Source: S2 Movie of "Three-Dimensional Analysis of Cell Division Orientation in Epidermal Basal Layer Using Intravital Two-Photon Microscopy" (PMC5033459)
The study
The authors set up non-invasive two-photon imaging of skin in living, anaesthetised adult mice (albino, hairless R26H2BEGFP males, 8-12 weeks old). They film basal cells of the epidermis at several body sites and measure how cell divisions are oriented relative to the basement membrane.

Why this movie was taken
It is the dorsal (back) skin example, following one basal cell chosen because it divides during the recording. No drug or wound is applied. All cells express histone H2B-EGFP, which labels chromatin in nuclei (green). The second harmonic signal from dermal collagen, used to locate the border between epidermis and dermis, was also recorded; it is presumably the magenta. Left panel: cropped x-y plane at 24 µm depth, scale bar 5 µm. Right panel: three-dimensional view, with depth from the skin surface marked 0-50 µm and red arrows on the dividing cell. One frame every 3 min, 0 to 240 min; drift was corrected.

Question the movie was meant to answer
How does the chromatin of a dorsal basal cell change during division, and how is the division oriented relative to the basement membrane?

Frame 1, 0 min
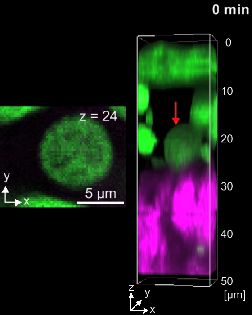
The epidermis renews itself from its basal layer, where keratinocytes attached to the basement membrane divide to replace cells that move up, differentiate and are shed. Division orientation matters: a spindle lying parallel to the membrane leaves both daughters in the basal layer, whereas a perpendicular one places one daughter above, a route often linked to stratification. H2B-EGFP sits in nucleosomes, so it will report chromatin condensation, plate alignment and the axis along which the chromosomes separate. The dermal collagen, presumably the second harmonic signal, begins at about 27 µm and marks the approximate level of the basement membrane, which is not itself labelled.

The chosen cell is still in interphase. Its nucleus is a smooth-edged sphere about 8 µm across, resting just above the collagen, with finely mottled chromatin and no separate chromosomes. The darker patches inside are probably nucleoli, which exclude most histone. Its H2B signal is weaker than in the flatter neighbouring nuclei, probably because its chromatin is spread through a larger volume, though reporter levels may also differ between cells. Since the cell was selected because it divides, a large round nucleus fits G2, but DNA content is not measured here. No division axis can be read yet.

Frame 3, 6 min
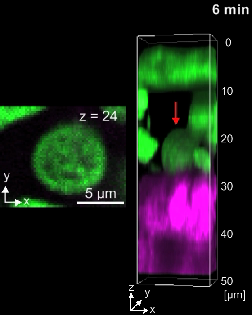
The cell's chromatin may be starting to condense, but the nucleus is still intact. Over these 6 minutes the H2B signal becomes somewhat coarser: brighter clumps gather along the nuclear edge and around darker gaps that are now sharper, while the outline stays round and about 8 µm across. In other cells entering mitosis, condensin and mitotic kinases begin compacting chromatin inside an intact envelope, often with chromatin held at the nuclear periphery, so this texture would fit late G2 or very early prophase. No separate chromosome threads are visible.

A change in sampling could explain part of it. The surface layer, the neighbouring nuclei and the chosen nucleus all sit about 1 µm deeper, so the fixed 24 µm plane now cuts this nucleus at a different level. That shared shift is tissue movement, not migration of the cell, which remains just above the collagen. Continued coarsening would support prophase; the division axis is still unreadable.

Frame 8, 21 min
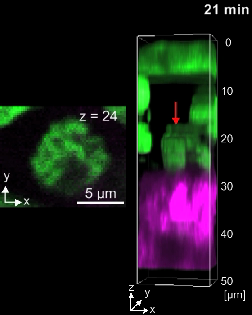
The cell has gone through prophase and has probably just entered prometaphase. Its texture wavered until about 12 min, so the coarsening noted at 6 min was weak evidence. By 15 to 18 min, H2B-labelled chromatin forms thicker, winding strands inside a still-round nucleus, as expected when condensin compacts the chromosomes.

The abrupt step comes between 18 and 21 min: the smooth boundary gives way to a lobed outline, and the chromatin becomes a horseshoe of thick clumps around a chromatin-poor gap about 3 µm wide that opens to one side. Loss of the round outline suggests that the envelope has broken down, though neither envelope nor lamina is labelled. In other cells, early prometaphase chromosomes often ring the forming spindle, so microtubules may occupy this gap; a centrosome denting the nucleus is another possibility.

The chromatin remains just above the collagen, but the blocky side profile probably reflects tissue motion during the stack. With no plate yet, the division axis remains unreadable.

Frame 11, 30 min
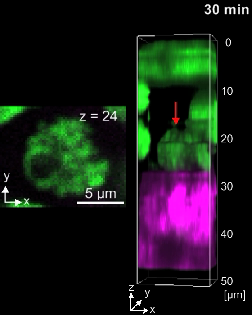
The chromosomes are rearranging but have not congressed into a plate, so the cell is probably still in prometaphase. By 24 min H2B-labelled chromatin juts out as a thick arm beside a deep cleft, and by 27 min it has broken up in this plane into separate blocks. Such loose, irregular edges strengthen the case for envelope breakdown. By 30 min the blocks have merged into a lumpy mass about 9 µm wide, with a thin chromatin rim closing around a gap of roughly 3 µm.

That gap was open-sided at 21 min and now lies enclosed at a different side of the mass. In other cells, motors and growing microtubules shuffle chromosomes around the forming spindle, which could move such a gap; a single plane that shifts slightly through the chromatin could do the same. Spindle position is therefore still a guess.

The chromatin still spans about 17 to 27 µm in depth, just above the collagen, with no flattened face to reveal a division axis.

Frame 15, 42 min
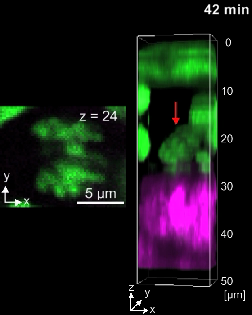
The cell is probably still in prometaphase, although its chromatin now lies in two main groups in this plane. At 33 min, gaps on opposite sides of the H2B mass pinch it to a narrow waist. By 36 min two lumpy groups, each about 7 to 8 µm long, face each other with weak, irregular chromatin between them, and at 42 min a distinct clump sits in the middle.

This could be mistaken for anaphase, but no compact plate came first, and the groups stay about 5 µm apart from 36 to 42 min, whereas separating chromatids normally keep moving apart over a few minutes. A ring of chromosomes around a spindle, cut by the optical plane, would fit better. The opposed gaps might then hold the two spindle poles, with the central clump probably chromosomes that have not yet aligned.

In depth, the chromatin becomes an uneven, sloping mass just above the collagen. Ring and early anaphase predict different division axes, so orientation remains unresolved.

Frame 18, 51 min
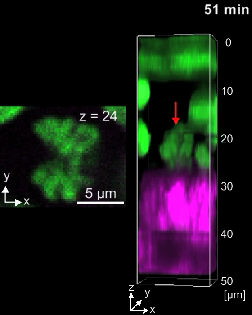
The cell is most likely still held in prometaphase, about 30 minutes after its envelope probably broke down. Its two H2B-labelled groups stay about 5 µm apart, centre to centre, and chromatin still links them. That weakens the anaphase alternative raised at 42 min, because separating chromatids should have moved clearly apart by now.

The linking chromatin does change: the distinct central clump is lost by 45 min, and by 51 min a thin bridge joins the groups mainly on one side, making an open C around a chromatin-poor gap. Chromosomes still jostling around a spindle could produce this, though the tissue has risen about 1 µm by 51 min, so the plane now cuts slightly deeper. In other cells, unattached kinetochores keep the spindle checkpoint active and delay anaphase; whether that is happening here is a guess.

In depth, the chromatin becomes a more upright, ridged mass just above the collagen, but no clear plate reveals the division axis. The H2B signal deep in the dermis at 48 min, seen with a changed collagen pattern, is probably a dermal nucleus brought in by tissue motion.

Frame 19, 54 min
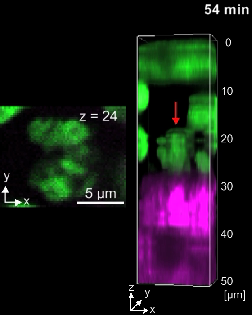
The cell still has no metaphase plate, so prolonged prometaphase remains the best reading, with its chromosomes unevenly arranged. The thin H2B bridge of 51 min has given way to weaker, patchy chromatin, and a bright rod about 2 to 3 µm long now lies between the groups, close to one of them. Its size would suit a condensed chromosome or a small cluster not yet aligned, perhaps being moved by spindle microtubules and motors.

The groups are roughly 6 µm apart, slightly more than before, but the rod and patchy chromatin between them give little support for clean anaphase. Surface layer and neighbouring nuclei have sunk back about 1 µm, so the fixed plane cuts this chromatin at a shallower level; that could account for both the rod's appearance and the small gain in spacing.

In depth, the chromatin still sits just above the collagen. Its stepped edge probably reflects motion during the stack, and the division axis remains unresolved.

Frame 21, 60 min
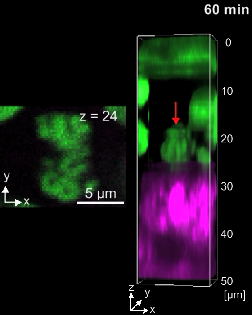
The chromosomes may be starting to gather toward a plate, though the cell is probably still in prometaphase. At 57 min an arm of H2B-labelled chromatin reaches from one group toward the other across a slanting gap. By 60 min thick, winding strands join the groups along one side, giving a continuous mass about 9 µm long with a waist 3 to 4 µm wide. Renewed continuity argues further against the anaphase reading, since separated chromatids would not normally rejoin.

Kinetochore motors and microtubules could be drawing the chromosomes toward a midzone. A small clump lies apart on one flank, perhaps an unaligned chromosome. However, the tissue has risen 1 to 2 µm, so the plane now cuts deeper and could pass through an existing connection, as at 51 min.

The chromatin remains an upright, ridged mass just above the collagen. If it matures into an upright plate, the spindle would lie roughly parallel to the basement membrane, but the notched, uneven edges make that only a prediction.

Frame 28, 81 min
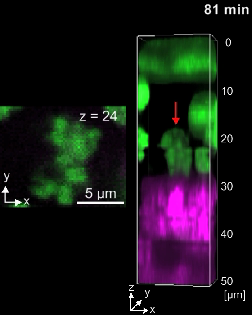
The chromosomes keep reshuffling, yet they stay gathered in an upright mass that increasingly resembles a ragged metaphase plate, about an hour after the envelope probably broke down. A cleft divides the H2B-labelled mass at 63 min, chromatin encircles a gap about 2 µm wide at 72 min, and uneven bands span the middle at 75 to 78 min. Even so, apart from a shifted cut at 66 min, the mass keeps the shape reached at 60 min, about 10 µm long and 5 µm wide, and its middle is better filled than before 60 min. At 81 min a knobbly main part trails into clumps about 2 µm across, probably chromosomes not yet aligned.

Late prometaphase and an untidy metaphase both fit. Another basal cell in the same dorsal recording holds a toothed plate, about 8 to 9 by 4 to 5 µm, for roughly 50 minutes before it divides, so a slow, ragged plate is not peculiar to this cell. Microtubules capturing and losing kinetochores could drive the reshuffling; whether the spindle checkpoint, anaesthesia, cooling or light exposure slows the cell cannot be tested here. The tissue sits about 2 µm deeper than at 60 min, so some of the new pattern is a shallower cut.

In depth, the chromatin stays a narrow, upright mass just above the collagen, with a step that matches a break in a neighbouring nucleus and so implicates motion. An upright plate would predict a division parallel to the basement membrane, but no separation shows the axis yet.

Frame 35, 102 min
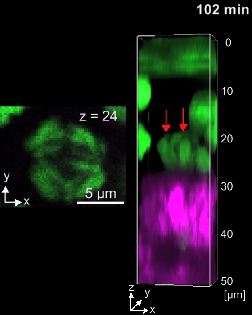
The cell has probably entered anaphase, between 99 and 102 min, about 80 minutes after its envelope seemed to break down. From 81 to 99 min its chromosomes stay in a shifting, ragged mass about 10 to 11 µm long and 5 µm wide, twice as long as wide, so it was probably a loose metaphase plate seen edge-on. Within one 3-minute step, the H2B signal then opens into two facing crescents about 4.5 µm apart, split across the mass's short axis. That speed fits separase cutting cohesin and the spindle pulling sister chromatids apart. Both crescents curve toward the midzone, and the thin strands between them may be trailing arms.

The wait before anaphase is not peculiar to this cell: another basal cell in the same dorsal recording takes about 75 minutes from losing its round outline to splitting. A checkpoint fault in this one cell therefore becomes a less likely reason than the normal pace of this tissue or conditions both cells share.

In depth, the two sets now lie side by side at about 19 to 27 µm, as the paired arrows mark. The division axis therefore looks roughly parallel to the basement membrane, as the upright plate predicted, and both daughters should start out basal. The new axis lies across the line joining the two groups seen from 36 min, supporting a ring or ragged plate then, not anaphase. Cytokinesis is not visible with this label.

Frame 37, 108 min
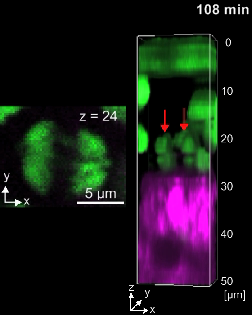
The cell is in anaphase, and the continued separation confirms the division called at 102 min. By 105 min the strands that crossed the midzone have mostly cleared, as trailing chromosome arms are drawn into the two sets. By 108 min each set has drawn in from a broad crescent to a narrower bar about 8 µm long, and its H2B signal is about a third brighter while nuclei across the field do not brighten. Chromatin packing more tightly as the arms follow the centromeres would produce this, although chromatin turning into the optical plane could add to it. The centres of the sets have moved from just under 5 to nearly 6 µm apart. This is slower than the initial split, so most of the separation had occurred by 102 min; spindle elongation or the last poleward movement could account for the remainder. A faint haze still linking the sets may be a lagging arm or out-of-focus chromatin.

Both sets remain at about 19 to 27 µm, just above the collagen, so the axis still lies roughly parallel to the basement membrane. The breaks across both sets at similar depth probably reflect motion during the stack. Neither nuclear reformation nor cytokinesis can be established yet.

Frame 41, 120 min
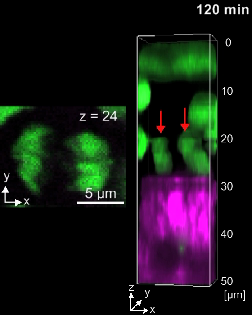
The cell is probably still in late anaphase, with its two chromatin sets parting slowly. The distance between their centres grows by almost 1 µm over 12 minutes, from under 6 to about 6.5 µm, and the H2B haze across the midzone fades, as expected once trailing chromosome arms are drawn in. Spindle elongation probably drives this movement. The tissue sinks about 1 µm by 117 min, but both sets lean the same way, so a shallower cut alone would shift them together rather than apart. The H2B signal stays at least as bright as at 108 min, so nothing yet shows the chromatin decondensing into telophase nuclei.

The sets now differ in shape: one is a thin crescent, while the other is broader and more compact, with a persistent cleft across it. This could be early chromatin rounding or two tilted plates cut at different levels; neither looks like a smooth interphase nucleus.

In depth, the breaks seen at 108 min are largely gone by 117 min, supporting motion as their cause. Both sets remain side by side just above the collagen, so the axis stays roughly parallel to the basement membrane. Cytokinesis remains unseen.

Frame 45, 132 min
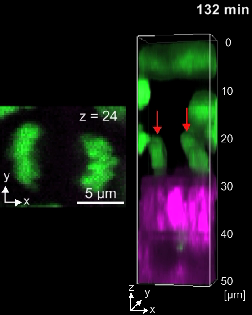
The cell is driving its two chromatin sets apart somewhat faster than over the previous 12 minutes. The centre-to-centre distance grows steadily from about 6.5 to nearly 8 µm, and the H2B haze beside the midzone clears. The sets move in opposite directions, which a shift in the optical plane would not readily produce. Spindle elongation, with midzone microtubules sliding and motors pulling at the cortex, could drive this, as could a furrow pushing the daughters apart; neither is labelled.

The chromatin also reaches its brightest H2B signal, about a fifth brighter in one set and a tenth in the other than at 120 min, while nuclei across the field do not brighten. This fits late anaphase: in some cultured cells light microscopy places maximal compaction then, although electron microscopy of others finds chromosomes already swelling (PMC11346515). Reorientation of the plates within the optical section could contribute. One set is now a narrower, brighter bar. The other is a jagged crescent with blunt fingers pointing to the midzone, probably chromosome arms trailing behind the centromeres, so rounding has not begun.

Both sets lean the same way but remain side by side just above the collagen. In embryonic epidermis, oblique divisions usually turn planar or perpendicular within about 30 minutes of anaphase onset (PMC6959978); here the axis began roughly parallel and shows no such turn over the same time.

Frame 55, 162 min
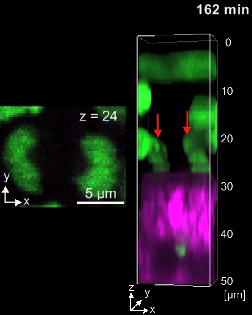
The daughter chromatin is now decondensing, so the cell has most likely moved from late anaphase into telophase. By about 141 min the blunt fingers that faced the midzone have merged into a smoother crescent, and from then to 162 min both H2B-labelled sets become more even in texture, slightly thicker and steadily dimmer. Neighbouring nuclei stay bright, so general bleaching is unlikely; chromatin spreading through a larger volume fits better, although the tissue sits almost 1 µm deeper and the plane cuts a little shallower. In other cells, mitotic kinase activity falls and a new envelope forms at this stage, but no envelope is labelled here.

Separation has nearly stopped, holding at about 8 µm, which suggests that spindle elongation is finished. The sets stay curved toward the midzone and are not yet round nuclei, an hour after anaphase began.

Both remain just above the collagen at similar depth, keeping the division axis roughly parallel to the basement membrane. Cytokinesis cannot be judged.

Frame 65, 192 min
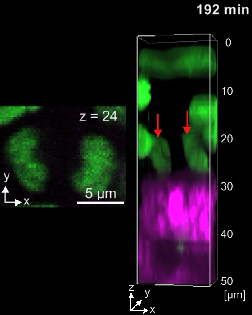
The daughters are still rebuilding interphase nuclei, and the two chromatin masses now drift back toward each other. Their centre-to-centre distance falls gradually from about 8 to a little over 7 µm. The tissue rises about 1 µm by 192 min, so the plane cuts deeper, but both masses lean the same way; that would shift them together rather than closer. Spindle elongation is evidently over. The inner faces close in by about 0.7 µm but the outer faces by only about half as much, so recoil of whole nuclei and swelling toward the midzone probably both contribute. In other cells, daughters respread after division and their nuclei can move back toward the midzone.

The H2B signal dims by about 15%, but neighbouring nuclei lose roughly 10 to 15% over the same time, so most of this is probably bleaching or weaker signal rather than chromatin spreading. The masses have not grown clearly larger in this plane. Further decondensation in telophase or early G1 is therefore plausible but weakly supported after 162 min. Each mass remains kidney-shaped, with its concave side facing its sister, so rounding lags well behind.

Both daughters stay side by side just above the collagen, with neither rising above the other, which supports a division roughly parallel to the basement membrane. Cytokinesis remains unlabelled.

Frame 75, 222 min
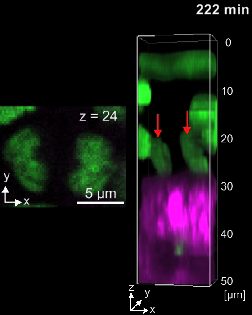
The daughters have settled into a slow phase, probably late telophase or early G1. Their approach is slowing: centre-to-centre spacing goes from a little over 7 to about 7 µm in 30 minutes, so any recoil toward the midzone is largely finished. Most of the remaining closure comes from one daughter and from inner faces bulging slightly toward the midzone, while the tissue changes depth by well under 1 µm.

The H2B signal falls by a further 8 to 10%, but nuclei across the field fade by about as much, and neither mass covers a larger area. The dimming is therefore no evidence of continued decondensation; the chromatin may already be close to its early G1 state, or change too slowly to detect. The interiors look more mottled, with weak patches that could be nucleoli re-forming, though noise could also produce them as the signal fades. Two hours after anaphase began, each nucleus is still kidney-shaped and notched toward its sister, unlike the mother's sphere.

Both daughters stay side by side just above the collagen, so neither has visibly left the basal layer, and the division still reads as roughly parallel to the basement membrane.

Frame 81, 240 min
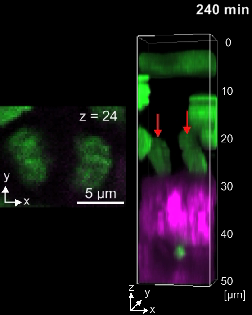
The daughters hold steady for the rest of the recording, in a state that fits early G1. Their spacing stays at about 7 µm and their outlines barely change through 237 min, so the recoil toward the midzone has ended.

At 240 min both nuclei abruptly look smaller and less notched, and one is dimmer, with brighter threads around darker gaps. This is probably a deeper cut rather than a burst of rounding or recondensation: the tissue has risen slightly, faint collagen signal enters the plane beside one daughter, and jagged steps in both daughters and a neighbouring nucleus indicate motion during the stack. The gaps could be nucleoli re-forming, but one frame cannot show that.

Nearly 140 minutes after anaphase began, neither nucleus has regained the mother's spherical shape. Both still lie side by side just above the collagen, so this division was roughly parallel to the basement membrane and left both daughters basal, at least so far. Their later fate, and completed cytokinesis, are beyond this label and recording.

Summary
Basal keratinocytes renew the epidermis by dividing on the basement membrane, and the spindle's orientation sets where their daughters start. Here one such cell begins with a round interphase nucleus about 8 µm across. Its chromatin thickens into strands by 15 to 18 min, as in prophase, and loses its smooth outline by 21 min, so the envelope has probably broken down. The condensed chromosomes then shift between rings and paired groups (42 min) and from about 60 min gather into a ragged, upright mass about 10 by 5 µm, probably a loose metaphase plate still being aligned by microtubules. Between 99 and 102 min they split into two sets, most likely through cohesin cleavage and spindle pulling. The sets are just under 5 µm apart at first and reach nearly 8 µm by 132 min, with a late gain that suggests spindle elongation; their H2B signal is brightest then, as if packed most tightly. By about 141 min the chromatin is smoothing and dimming as it decondenses, clearly until 162 min. The daughters draw back to about 7 µm by 222 min and stay kidney-shaped through 237 min, probably in early G1.

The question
The movie answers the question largely. It shows the chromatin sequence well: a smooth sphere at 0 min, thick strands at 15 to 18 min, irregular clumps from 21 min, an upright ragged plate-like mass from about 60 to 99 min, two separating sets from 102 to 132 min, and decondensation by about 141 min. The exact start of metaphase is unclear, because the plate stays loose and its middle keeps changing in this plane. The division is roughly parallel to the basement membrane: from 102 min through 132 and 240 min, both sets lie side by side at about 19 to 27 µm, just above the collagen. Their depths agree to within about 1 µm across 6 to 8 µm, a tilt of about 10° or less in this view. Collagen only approximates the membrane's position, and this is one cell. Cytokinesis and later daughter fate are not shown.

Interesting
First, the chromosomes take about 80 minutes from apparent envelope breakdown to anaphase. Another basal cell in the same dorsal recording takes about 75 minutes, and a third holds a ragged plate for about 50 minutes before dividing. The slow pace is therefore shared: it may be normal for adult back skin, or anaesthesia, cooling or light may slow all these cells, which is a more likely reason than attachment errors in this cell alone. The durations are fairly certain; the cause is not. Tubulin and Mad2 reporters, with varied laser dose and skin temperature, could separate these.

Second, the sister chromatin masses separate to 8 µm, then return to about 7 µm between 162 and 222 min. The inner faces move in more than the outer ones, so daughters recoiling as they respread and nuclei swelling toward the midzone may both contribute. I am fairly sure of the approach, but not of its cause. Tracking centroids in full 3D with a membrane label would test it.

Third, both nuclei remain elongated and mostly notched nearly 140 minutes after anaphase. This could reflect slow envelope and lamina rebuilding, or confinement in narrow daughters. The shape is clear until 237 min; the explanation is a guess. The late dimming does not help, since neighbouring nuclei fade about as much. Lamin and membrane reporters, followed for longer, would distinguish them.

